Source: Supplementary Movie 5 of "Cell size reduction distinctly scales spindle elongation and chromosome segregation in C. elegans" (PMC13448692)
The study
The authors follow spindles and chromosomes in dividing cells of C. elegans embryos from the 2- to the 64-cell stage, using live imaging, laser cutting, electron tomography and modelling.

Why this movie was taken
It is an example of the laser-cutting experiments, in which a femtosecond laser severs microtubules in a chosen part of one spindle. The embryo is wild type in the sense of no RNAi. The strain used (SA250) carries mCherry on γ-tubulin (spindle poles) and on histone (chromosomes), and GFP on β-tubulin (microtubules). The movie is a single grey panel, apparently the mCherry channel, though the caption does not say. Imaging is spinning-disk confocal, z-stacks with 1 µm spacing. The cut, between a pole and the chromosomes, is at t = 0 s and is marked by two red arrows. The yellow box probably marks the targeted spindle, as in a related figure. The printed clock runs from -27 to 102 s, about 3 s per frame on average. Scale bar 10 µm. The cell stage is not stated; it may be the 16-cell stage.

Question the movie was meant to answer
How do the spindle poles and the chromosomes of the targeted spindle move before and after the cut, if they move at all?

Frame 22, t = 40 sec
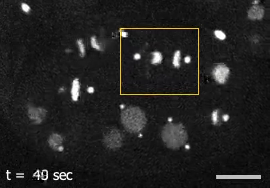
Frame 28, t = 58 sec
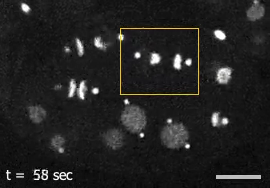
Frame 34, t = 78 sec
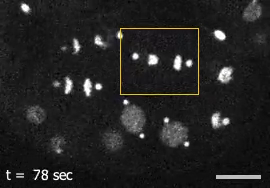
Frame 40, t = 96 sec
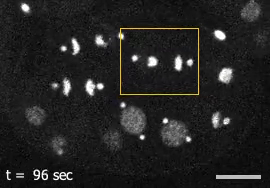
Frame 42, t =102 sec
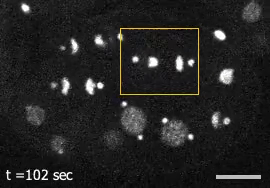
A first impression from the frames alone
A third 5 s clock pause falls about 10 s after the broad spindle enters anaphase, so the 'uncut' reference may also have been irradiated. The clock runs in 3 s steps except for 0-5 s (the marked cut), 23-28 s (when the upper neighbour recoils) and 61-66 s. Each pause falls within roughly 6-15 s of anaphase onset in one spindle, and the third matches the broad one. No pole recoil is seen across this pause: sisters part further, poles change little and the links shorten. The plate nearer the target already bulges toward its pole at 61 s, then shows a dark centre or ring-like outline at 66-69 s, and becomes lens-shaped by 72 s. Inference: a cut may have missed, hit a non-load-bearing region or touched chromatin; or the pause was only a stage or laser operation. If irradiated, this spindle is either an off-target control or a compromised reference, and its early pole-to-chromatid shortening should not be called unperturbed without checking.

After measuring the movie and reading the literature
Third clock pause leaves neighbour spindle visibly undisturbed
In one movie the clock pauses three times, each soon after a different spindle starts parting its chromosomes; two pauses go with a visible cut, but across the third the spindle shows no detectable recoil, and its odd chromosome shape began before the pause.

Untested first: no available data say whether the laser fired at 61-66 s. What follows concerns one broad spindle in one movie.

The clock reading is right. Three of 41 steps last 5 s: 0-5, 23-28 and 61-66 s. All three begin at a similar stage, with sisters 2.94, 2.06 and 2.70 um apart in the target, upper and broad spindle. Two of the three go with a cut. The first is marked; at the second, unlabelled one, the upper spindle's poles leap from about 9.0 to 12.4 um and a hazy stripe appears. It is reasonable, though inferred from three events and after the fact, that the third pause was aimed at the broad spindle.

No effect of the third pause is seen. Poles go from 8.33 to 8.68 um and sisters from 2.70 to 3.33 um. Fitted steps are zero within error in all four distances. The scar measure is 6.6, within the region's 4.0-8.3 range, against 14.3 for the upper cut.

These negatives have limits. By a simple extrapolation the known target cut stands out by only 0.48 um in its first frame, little above the scatter of the broad spindle, so smaller responses would be missed. Injected test stripes are found when long, but not when short at the midzone or near-pole side. Fig. S3 and Table S7 contain small 16-cell responses. A weak, short or out-of-plane exposure therefore remains possible; a strong cut in the imaged plane does not.

The plate shape does not support a hit. Its dark interior is present at 58 and 61 s (index 0.54, 0.51), scarcely changes across the pause (0.49), and fills by 81 s; the bulge also precedes the pause. The spindle swings in the image meanwhile, and another plate in the embryo is cup-shaped with no linked pause. A curved plate at changing tilt is the simplest reading, but no other plate reproduced the ring, so the cause is not shown.

Near-link shortening also began before the pause, and poleward chromatid movement is reported in unperturbed early embryos (PMC12621997).

In the figures and passages read, the source does not discuss repeated cuts in one embryo or the origin of its controls; its control curves lack the 0-5 s gap, which argues against a scored sham.

Conclusion: a procedural pause, probably aimed at this spindle, with no detected biological consequence. Only the laser log or GFP channel can settle exposure; data from this spindle after 61 s deserve that check.

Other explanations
1. Acquisition or stage pause unrelated to the broad spindle, including GFP check imaging (about 30-35%). FOR: Methods mention GFP images and a computer-controlled stage and shutter; Fig. 4c shows tubulin at -2 and 3 s. AGAINST: the other 2 pauses go with cuts.

2. Weak, short or out-of-plane cut of the broad spindle (about 10%). FOR: Table S7 16-cell change in pole speed is +0.112+-0.083 (pole-side) and +0.081+-0.092 um/s (midzone), so low responders exist; short scars are invisible to my test; the sisters slow by about 0.09 um/s, more than the control mean of 0.014 and within the spread of pole-side cuts (0.048+-0.036). AGAINST: the slowing is smooth and began with early anaphase; no jump.

3. Laser made the plate hole (under 5%). AGAINST: the hole is there at 58-61 s.

4. Cut elsewhere (about 5%). No stripe in whole-field maps or right-hand cells; the target's poles tilt by about 2 px but its length changes only 11.57 -> 11.77 um. Short scars would be missed.

5. Codec or saturation artefact in plate texture. Smoothing, static debris and saturated pixels are real, but the dark patch lasts several frames.

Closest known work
PMC13448692 (source, opened): same embryo and method, boxed cut only. The 5 s gap in its cut curves already explains what a 5 s pause can mean; what is left is that this movie holds two further pauses, one with an unlabelled recoil.

PMC12621997 (opened in passages): unperturbed early embryos show poleward chromatid movement that grows with successive divisions, about 50% at 64 cells. Same as the link shortening here; differs in having no laser neighbour. Nothing about the shortening is left as new.

PMC12632992 (bioRxiv version, passages opened): same methods; nothing on repeated cuts found.

PMC5684144 (abstract only): oocyte ablation.

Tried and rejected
- First target and some reference tracks used wrong seeds; redone in a check.
- Early target separations in a check are mis-segmented.
- Scar test is weaker than it first looked: injected short stripes at the midzone and near-pole side are not found. On the target its p99 is only 8.9, although the stripe is visible by eye.
- Step test is only moderately sensitive: the real target cut gives +0.48 um in its first frame.
- Ring control failed: the target's uncut plate mostly stays at 0.79-0.89, and the far broad plate's 0.40 at 55 s is probably a split edge. No unirradiated plate shows the identical ring.
- Movie S1 is unusable for plate shape.

